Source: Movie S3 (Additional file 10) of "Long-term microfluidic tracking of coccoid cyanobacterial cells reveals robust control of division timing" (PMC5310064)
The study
The authors culture the unicellular cyanobacterium Synechocystis sp. PCC6803 in a microfluidic chip with switchable LED lighting, film single cells over days in continuous light or in 12-h light-dark cycles, and measure cell size, division and lineages by image analysis.

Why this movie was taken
It belongs to the light-dark cycle experiments and compares two periods side by side. The left panel, labelled "Light", is an illumination period; the right panel, labelled "Dark", is a dark period. Both show the same area of the same chamber, at different times. Images are bright-field, without fluorescent markers, at 20x; dark-period images use millisecond pulses of low-intensity light. Chambers are 25 µm high, were pre-treated with polylysine to promote attachment, and do not confine cells to one direction. The methods give one image every 10 min; the interval for this file is not stated separately, and there is no clock or scale bar. Cells are typically 1–2 µm.

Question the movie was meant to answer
How does the behaviour of the cells, including their movement, compare between an illuminated and a dark period?

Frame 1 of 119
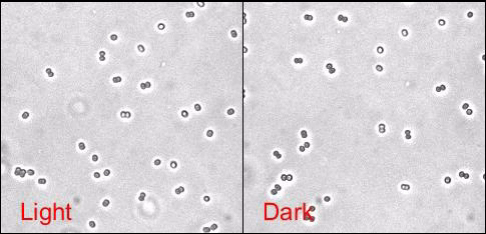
Synechocystis PCC6803 is a spherical cyanobacterium that lives on light: its thylakoid membranes turn absorbed photons into ATP and NADPH, which drive carbon fixation and growth. In other work, cells in the dark respire stored glycogen, and growth and division slow sharply or stop. Motile strains crawl on surfaces by twitching, extending and retracting type IV pili with ATP-driven motors, and photoreceptors bias that crawling relative to light. The chamber leaves cells free to move in any direction across its polylysine-treated surface, so the comparison can test whether darkness affects growth, movement or both.

In both periods the population starts sparse, as single cells and many pairs. Some pairs are dumbbells still joined at a constricted septum, while others are two rounded cells touching at a narrow waist or just apart, as expected of sisters at successive stages of binary fission. Dividing forms are therefore present at the start of the dark period too, probably carried over from growth in earlier light, so they do not show division in darkness. The light panel also holds one small cluster near its edge. Cell positions differ between the panels, so cells moved, divided or were exchanged between the two periods. A single frame cannot yet show motility; a few bright-centred cells probably just sit at a different focal height.

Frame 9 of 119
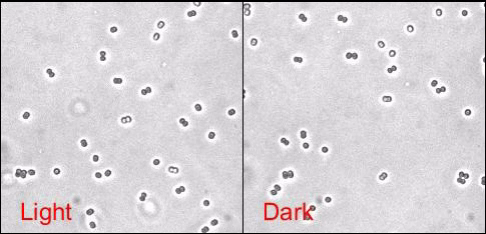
In the dark, more cells move, while most illuminated cells hold their places. One dark sister leaves its partner in frame 2 and comes to rest beside another pair; a second pair splits in frame 4, one daughter staying while the other moves several cell diameters away. A round form shows itself as a doublet and joins a neighbouring pair, making a cluster of four. Two round forms travel away together and come back, and in frame 9 they lie flat as four joined cells, so they were probably two doublets standing on end. Completed separation is therefore not needed for movement. In light, a few cells also relocate, so motility is not confined to darkness.

Neighbours move in different directions beside stationary cells, which argues against bulk flow. Twitching by type IV pili is the probable cause, with respiration supplying ATP in the dark, though weak attachment could contribute.

Two illuminated "single" cells also become doublets, one within a frame. That is probably an upright pair tipping over rather than fission, so, correcting the earlier note, some bright-centred cells may be pairs seen end-on. Neither period yet shows clear growth.

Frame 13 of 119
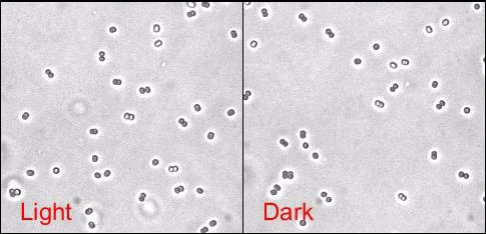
Darkness still leaves Synechocystis actively rearranging, and contacts between cells prove temporary. One dark dumbbell comes apart within a single frame, by frame 11: one daughter stays near the starting site while its sister lands about four cell diameters away, and both then hold. This is the release of an already constricted pair, not evidence of a new division. The four-cell cluster also splits, with one joined doublet leaving and the other staying, and in the trio formed earlier the pair withdraws from the single cell.

Another joined doublet jumps about four cell diameters in one frame and then stays at its new site, while the quartet formed of two doublets does not shift. Such moves and pauses fit pilus attachment and retraction better than steady drift, though the pili are unseen and loosened adhesion remains possible.

In light, most cells stay anchored, but one doublet relocates and then halts, and the edge cluster moves off, leaving a member behind. The difference is therefore one of degree. Neither population visibly grows.

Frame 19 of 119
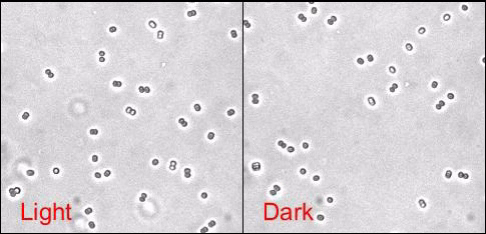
In darkness, Synechocystis keeps changing neighbours, and groups can move as a unit. The quartet leaves its site by frame 14 and shifts back and forth near the panel edge. Its outline alternates between pair-like and stacked, so it is probably turning out of the surface plane while staying together.

Elsewhere in the dark, a single cell joins a doublet in frame 14 and stays there. The two sisters that parted by frame 11 hold their separate places through frame 18, then one moves back beside the other in frame 19, so a partner's departure can be undone. A third doublet looks round in frame 17, as if standing on end, then moves beside another pair. Partial release from the surface followed by a pilus pull would fit, though neither is visible.

In light, most cells hold position. One doublet relocates beside another and stops, while several bright-centred doublets pivot almost in place, as if loosely tethered. Dark cells therefore still make more net displacements. Neither period shows a clear new division, and any enlargement of the lit cells is still too small to be sure of.

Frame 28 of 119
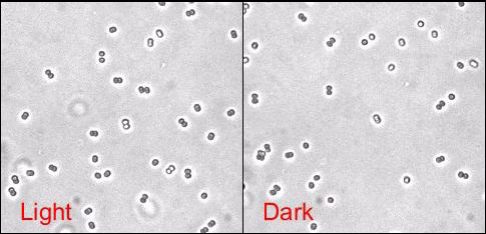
Dark Synechocystis cells keep alternating between travel and attachment. One joined doublet covers many cell lengths by frame 23, then stays put and only pivots, as expected if pilus pulling gives way to firm attachment. Another cell moves beside a stationary trio, then leaves. The quartet holds its site until about frame 25, then joins a neighbouring doublet while keeping its own cells together, so groups can merge without division. The reunited sisters stay close and relocate together in frames 26-28, perhaps held by mutual pilus or surface-polymer contact, though neither is visible.

In light, most cells remain fixed, and the bright-centred doublets mainly reorient, consistent with tethering at one point. The edge cluster resolves into two doublets in frame 28, and a round form tips into a doublet, then shifts and settles. These are better read as separation and reorientation than as new divisions. Photosynthetic growth is now detectable, though: most anchored lit cells lengthen slightly where they sit, with about a tenth more projected area than at the start, while anchored dark cells stay the same size. Darkness still allows more net movement, so whatever powers it does not depend on continuous photosynthesis; stored glycogen is the probable fuel. In other work too, Synechocystis keeps moving in the dark, without directional bias (PMC5340875).

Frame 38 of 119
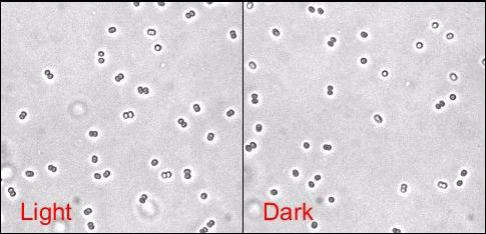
In darkness, Synechocystis sisters keep parting, and repeatedly one stays anchored while the other travels. The sisters that had come back together separate again by frame 35; one moves several cell diameters off, then both hold still. A lower doublet also comes apart: one daughter stays where it was, and its probable sister has moved off by frame 35 and continues toward another pair. Since these partners were already constricted or rounded apart, this is release of finished divisions or of a renewed contact, not new fission. Unequal grip, with pili pulling only one daughter, could explain it.

The doublet that joined the quartet has left by frame 30, so that merger was only a temporary contact. By frame 36 the quartet's site is empty; whether it dispersed or moved away is unclear. Another doublet stops beside a single cell for a frame or two, then passes it, leaving it in place.

Several dark pairs stay anchored throughout, so motility varies between cells. In light, most cells hold position and the bright-centred doublets mainly pivot, though one edge doublet leaves. Anchored lit cells keep enlarging slowly, as expected of cells fixing carbon, whereas anchored dark cells do not.

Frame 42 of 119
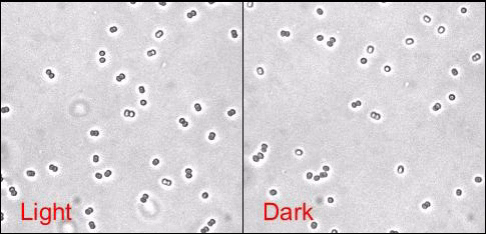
Dark Synechocystis cells keep exchanging neighbours, and several moves end in contact with other cells. Two near-touching cells part by frame 39; one stays close by while the other crosses about four cell diameters and stops beside an anchored doublet. They met only shortly before, so they need not be sisters. A long-anchored pair also parts, with one partner remaining and the other moving to the panel edge. Lower down, a doublet joins a pair's site by frame 40, and a nearby single cell arrives by frame 42, making a small cluster by aggregation rather than division. Cells may stop there because pili or surface polymers hold neighbours together, though neither is visible. A doublet beside the edge pair looks round, then paired again, as if tipping from end-on.

Anchoring can be temporary: one dark doublet that had held its site for many frames has left it by frame 40, and another by frame 42.

In light, separation also occurs: one long-stationary pair opens a gap in frame 42, but its cells stay close. One doublet leaves its long-held site and is at the edge by frame 41, while most cells hold position. These four frames are too few to show further lit growth, but the anchored lit cells remain larger than at the start, and the dark ones do not.

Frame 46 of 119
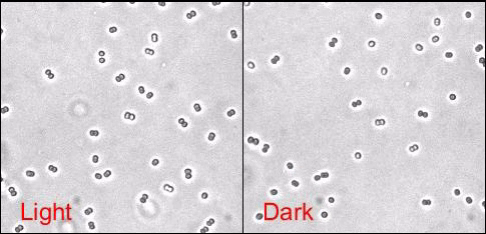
In darkness, Synechocystis keeps cycling between brief travel and firm attachment. One doublet tilted beside a lone cell in frame 42 lies flat a short way off in frame 43, then holds while the lone cell never moves. Another doublet travels until frame 44 and stops. Conversely, a cell that had held its place through frame 44 then leaves, so attachment is reversible.

Contacts stay just as temporary: the lower cluster loses its outer members by frame 43, leaving a trio, and near the panel edge one doublet-like form passes to the other side of its stationary neighbour by frame 44 and stays close to it. A pilus pull or a sticky surface tether could keep it there; neither is visible. A bright-centred doublet looks round in frame 42, paired in 43, nearly round in 44 and paired again in 45 as it wanders, which supports tipping on end rather than division.

In light, one cell swings gradually around its anchored neighbour and draws closer, and a doublet enters at the edge and creeps inward. Most others only pivot or stay put. Over so few frames neither population visibly changes in size.

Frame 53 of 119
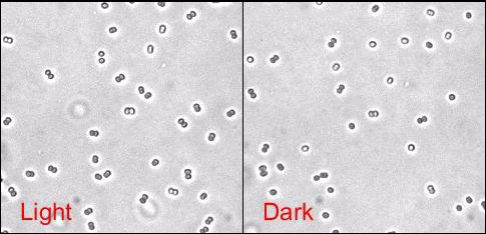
In the dark, Synechocystis still moves both as single cells and as multicellular groups. The apparent doublet at the panel edge shows four cells in frame 47, and this quartet then travels past its stationary neighbour doublet and stops on the other side by frame 51. It was probably the earlier quartet seen edge-on, so my suggestion that it might have dispersed is doubtful, though a joining doublet is possible. A group that keeps its shape while moving must be held together more strongly than it is attached to the surface.

Anchoring again ends abruptly: a doublet fixed through frame 51 has relocated by frame 52, and two near neighbours also leave their sites. A bright-centred doublet looks round in frame 53, supporting tilting on a loose tether. Pilus retraction, probably powered by respiration, remains the best explanation.

In light, most cells hold position and bright-centred doublets pivot, although one edge doublet shifts and another pair leaves. Photosynthesis is meanwhile being turned into cell mass: anchored lit cells have about a quarter more projected area than at the start, and several that began rounded are now elongated and beginning to look two-lobed, the approach to division. Anchored dark cells show no such change.

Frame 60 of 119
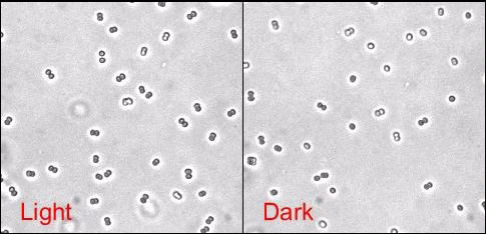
Dark Synechocystis cells keep switching between grip and travel, and letting go seems to involve lifting. Two doublets anchored near each other through frame 55 have both left by frame 56, and doublets near their old sites look bright-centred by 57; one then appears flat again in frame 58. Another doublet makes one short jump by frame 54 and stays anchored at its new site. A brief focus shift in frame 55 darkens most bright-centred forms too, supporting the idea that this look reflects height rather than a distinct cell state. A round form that tips into a doublet then mainly pivots, as expected on a loose tether.

The quartet disappears from view in frame 54, and a group is back at its site by frame 55. It reaches the edge by frame 58, and all four cells are evident again in frame 60, so it probably remained joined. Singles and a trio elsewhere stay fixed.

In light, most cells hold position, but two neighbouring doublets relocate, briefly meeting in frame 59 before separating. Anchored lit cells continue to lengthen slowly, so growth goes with holding still here, while anchored dark cells stay the same size.

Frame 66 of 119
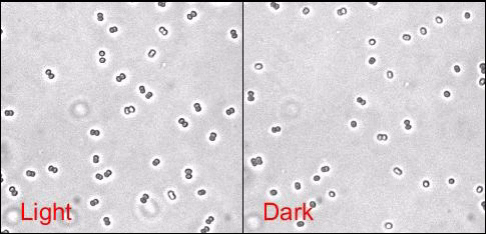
Dark Synechocystis cells keep releasing, tilting and re-attaching. One central doublet, anchored through frame 62, looks round and displaced in frame 63, flat again in 64, and settles at a new site by 65. A lower-left doublet likewise becomes bright-centred as it moves in frame 62, then holds until frame 65. Further right, a doublet fixed until frame 63 relocates in both 64 and 65, then appears nearly round in 66. Freeing one end while the other is tethered or pulled by pili would explain this sequence.

A single cell moves in steps from frame 64 and stops near another by 65. The trio that had stayed fixed for some twenty frames breaks up by 65. Two neighbouring bright-centred doublets instead move unevenly in the same direction, so weak drift of loosely held cells may contribute alongside twitching. The quartet stays put and opens out, with all four cells still together.

In light, most cells remain anchored; bright-centred doublets pivot or creep slightly, and one edge doublet shifts out and back. Several anchored lit cells are now distinctly two-lobed, a septum probably closing where they sit, while no anchored dark cell enlarges.

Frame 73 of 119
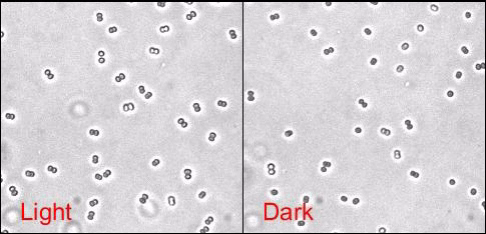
Dark Synechocystis cells now show the attachment half of the cycle clearly. Two bright-centred forms flatten into dark doublets by frame 67 and stay anchored. A third tilted doublet hovers until frame 69, looks round in 70, and is probably the one lying flat at a new site from frame 71. Standing up, moving and lying down again fits pili pulling cells that are only partly attached, though the pili remain unseen.

Contacts keep changing too. A loose doublet passes between an anchored doublet and the edge pair, then moves on. By frame 70 a single cell joins a doublet to make a trio, while another arrives beside a lone cell and shifts around it. The quartet holds until frame 72, then a bright-centred doublet sits close by in frame 73, probably the same group tilted edge-on.

In light, one doublet makes a single jump and holds. Another, fixed through frame 69, looks round in 71 and flat and displaced by 72, so lit cells use the same sequence, only less often. Anchored lit cells keep enlarging and now have about a third more projected area than at the start; anchored dark cells do not.

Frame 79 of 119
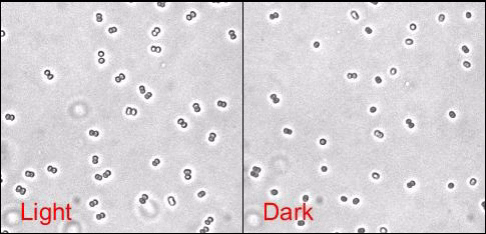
Dark Synechocystis again releases cells that had seemed securely attached. A round form held its place through frame 78, then in frame 79 appears as a flat doublet a short way off. It was probably a doublet standing on end that tipped over, since fission within one frame is implausible; dark round forms, like bright-centred ones, can therefore hide a partner. The doublet near the far-left edge also stays put through frame 78 before relocating.

The trio comes apart by frame 75. Its single cell remains while the probable doublet circles nearby, alternately round and paired, touches it again in frames 77–78, then pulls away. A loose tether or pilus pull could cause this. The quartet alternates between pair-like and four-cell views, supporting edge-on turning of one bound group.

In light, two neighbouring bright-centred doublets pivot around each other, and two other doublets make short steps by frame 77 and hold. Most remain anchored, so darkness still brings more frequent release. Cells that were single and rounded early in the light are now clear dumbbells at the same sites, which is growth toward division rather than tipping, because the change is slow and in place. No anchored dark cell shows it.

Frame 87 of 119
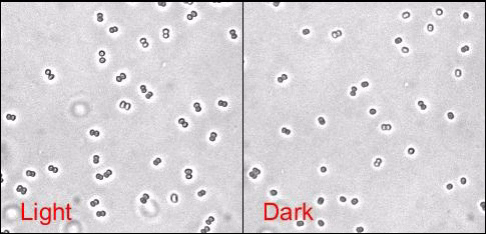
Dark Synechocystis cells pass through both halves of the attachment cycle here. One doublet moves stepwise until frame 82, lies still through 86, then looks round and displaced in 87, as if its grip failed at one end and it stood up. A round form instead appears elongated a short way off in frame 80, holds through 84, then jumps again by 85. Pilus retraction against unevenly attached cells would explain this stop-and-go pattern.

Settling is also clear. A tilted doublet approaches an anchored neighbour, pivots there, and lies flat by frame 86. Near the right edge, a bright-centred form holds until 84, then is dark and closer to its fixed neighbour by 86, supporting the reading that this contrast reports height above the surface. Several bright-centred forms wander nearby, so loose drift may contribute. The quartet and several singles stay fixed.

In light, two bright-centred doublets shuffle around each other and move apart, but most cells remain anchored. Almost every anchored lit cell is still enlarging, so the lit population keeps growing while it holds its place; the dark one shows no consistent growth.

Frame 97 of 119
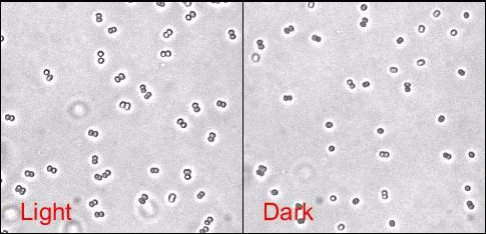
Dark Synechocystis cells show the order of release here: the grip seems to loosen before the cell leaves. A central doublet touching a lone cell stays put through frame 94, brightens at one end in frame 95, and by 97 is bright-centred and has swung away while its neighbour holds. The quartet leaves its site by frame 93, looks bright and pair-like in 93 and 95, and is compact and nearly back by 97, supporting one bound group turning on edge.

Attachment lasts unequal times. One doublet travels until frame 92, then stays anchored; a second stops beside it, but has gone by 97, when a bright-centred doublet lies nearby. Four cells or doublets that held position through frame 95 have shifted by 97 in different directions, arguing against shared flow. Intermittent pilus pulling on unevenly attached cells remains the probable cause.

In light, two bright-centred doublets circle each other without separating far, and one doublet fixed through frame 95 turns and makes a short jump by 97. Most stay anchored. Growth has begun a further round in some lit pairs: where two cells sat, one or both daughters are now two-lobed, making three- or four-lobed groups. Anchored dark cells show no growth.

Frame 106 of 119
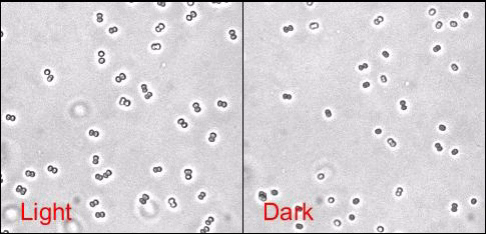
In the dark, Synechocystis cells remain active late in the period, and anchored cells act as temporary stopping points. One bright-centred doublet reaches a lone cell by frame 99, then stays beside it and only pivots. Another circles its anchored neighbour, lies flat against it in frame 103, tilts again, and is flat a short way off in 106. The lone partners hardly move, so the doublets are probably held by weak surface or cell contacts while pili pull on them; the pili remain unseen.

The quartet holds through frame 105, then lands beside a single cell in 106, again moving as one bound group. Toward the right edge, a doublet and a single cell meet by frame 102, stay together through 104, and are apart by 105. Below them, another doublet and single cell relocate in different directions by frame 101 and then hold, which argues against shared flow.

In light, the two bright-centred doublets near the top still shuffle around each other, while most cells stay anchored. The anchored cells are now mostly dumbbells, about half again as large in projected area as at the start, whereas the dark cells have not grown.

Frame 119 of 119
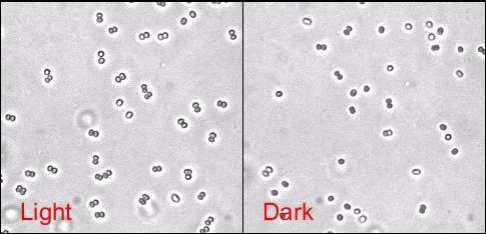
Synechocystis stays motile to the end of the dark period, and cells still exchange anchorage in both directions. Three dark forms gather near the centre, one by frame 110 and two more by 113, then hold through 119, while a nearby doublet jumps by frame 108 and stays. Release continues too: the long-fixed doublet to their left looks round and displaced by 116, probably standing on end, although loss of a sister is possible. Another, fixed through 118, has left by 119. The quartet leaves its stationary single neighbour by 114 and looks bright-centred and looser in 119.

In light, two pairs come apart, one by frame 112 and one by 118, with partners staying close. This probably completes earlier divisions. Most others remain anchored as dumbbells or small lobed groups, and their projected area ends about one and a half times its starting value, which is photosynthetic growth.

Overall, darkness brings more frequent movement without growth: about a third of dark forms shift by more than half a cell diameter from one frame to the next, against about a tenth of lit ones, with no common direction. Respiration-powered pili remain the best explanation, though weaker adhesion could contribute.

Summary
*Synechocystis* cells grow by photosynthesis, split by binary fission and cling to or crawl along surfaces. Times are in frames, because 119 frames at 10 min would exceed a 12-h period; in the companion light-dark movie one complete labelled period runs about 105–109 frames, so this movie may span roughly one period.

In light, many anchored round cells in frame 1 enlarge and constrict where they sit. The enlargement is detectable by about frame 28. They look two-lobed by frames 53–66 and are clear dumbbells by 79–119, and some pairs become three- or four-lobed groups. Their projected area ends about half again as large. Such slow, in-place change is growth and division, unlike the sudden tipping seen elsewhere.

In the dark, total cell area stays flat. Constricted pairs instead come apart from frame 2 onward, leaving many singles by 119. Cells, doublets and a quartet release, travel, pause and reattach throughout. Type IV pilus twitching, powered by respiration of stored glycogen, is the probable cause, although pili are invisible and weak adhesion with drift may contribute.

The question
The movie answers partly. The movement contrast is clear: from one frame to the next about 35% of dark forms shift by more than half a cell diameter, against about 11% of lit ones, and this hardly changes through either period. Dark movers show no net drift and no shared direction, which argues against flow. Frames 11, 52 and 97 show dark releases or jumps. Some lit cells also move (frames 59, 72), so the difference is in frequency. Growth differs in the opposite direction. The companion movie of one lineage likewise shows growth pausing in labelled dark periods and resuming in light.

The movie cannot establish the mechanism, or that darkness alone is responsible. In other work *Synechocystis* moves without bias in the dark, sometimes more slowly than in light, and blue light can stop its motility (PMC5340875), so light may be suppressing movement here rather than darkness promoting it. The movie compares one period of each kind, with different cell arrangements, unstated order and attachment history, and brief light pulses during dark imaging.

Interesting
1. Dark sisters can part, meet again and part once more (frames 11, 19, 35), whereas the lit sisters seen separating here stay close (frames 42, 118). Darkness may favour dispersal of daughters, but the companion continuous-light movie shows lit sisters also moving apart, so separation is not special to darkness. Unsure; test by tracking lineages over repeated, reversed light-dark cycles, with *pilA* or *pilB1* mutants and a flow control.

2. Dark doublets often brighten or look round before relocating (frames 63, 87, 95–97), suggesting that one end detaches first. Fairly sure about tilting, unsure what pulls. Test with fast z-stacks, labelled pili and varied surface coatings.

3. The dark quartet travels and turns as one unit (frames 9–19, 47–51, 106), so its cells bind each other more strongly than the surface. They may be undispersed sisters held by envelope or polymer. Fairly sure they stay bound, unsure of their origin. Test with membrane and polysaccharide stains, lineage tracking and exopolysaccharide mutants.

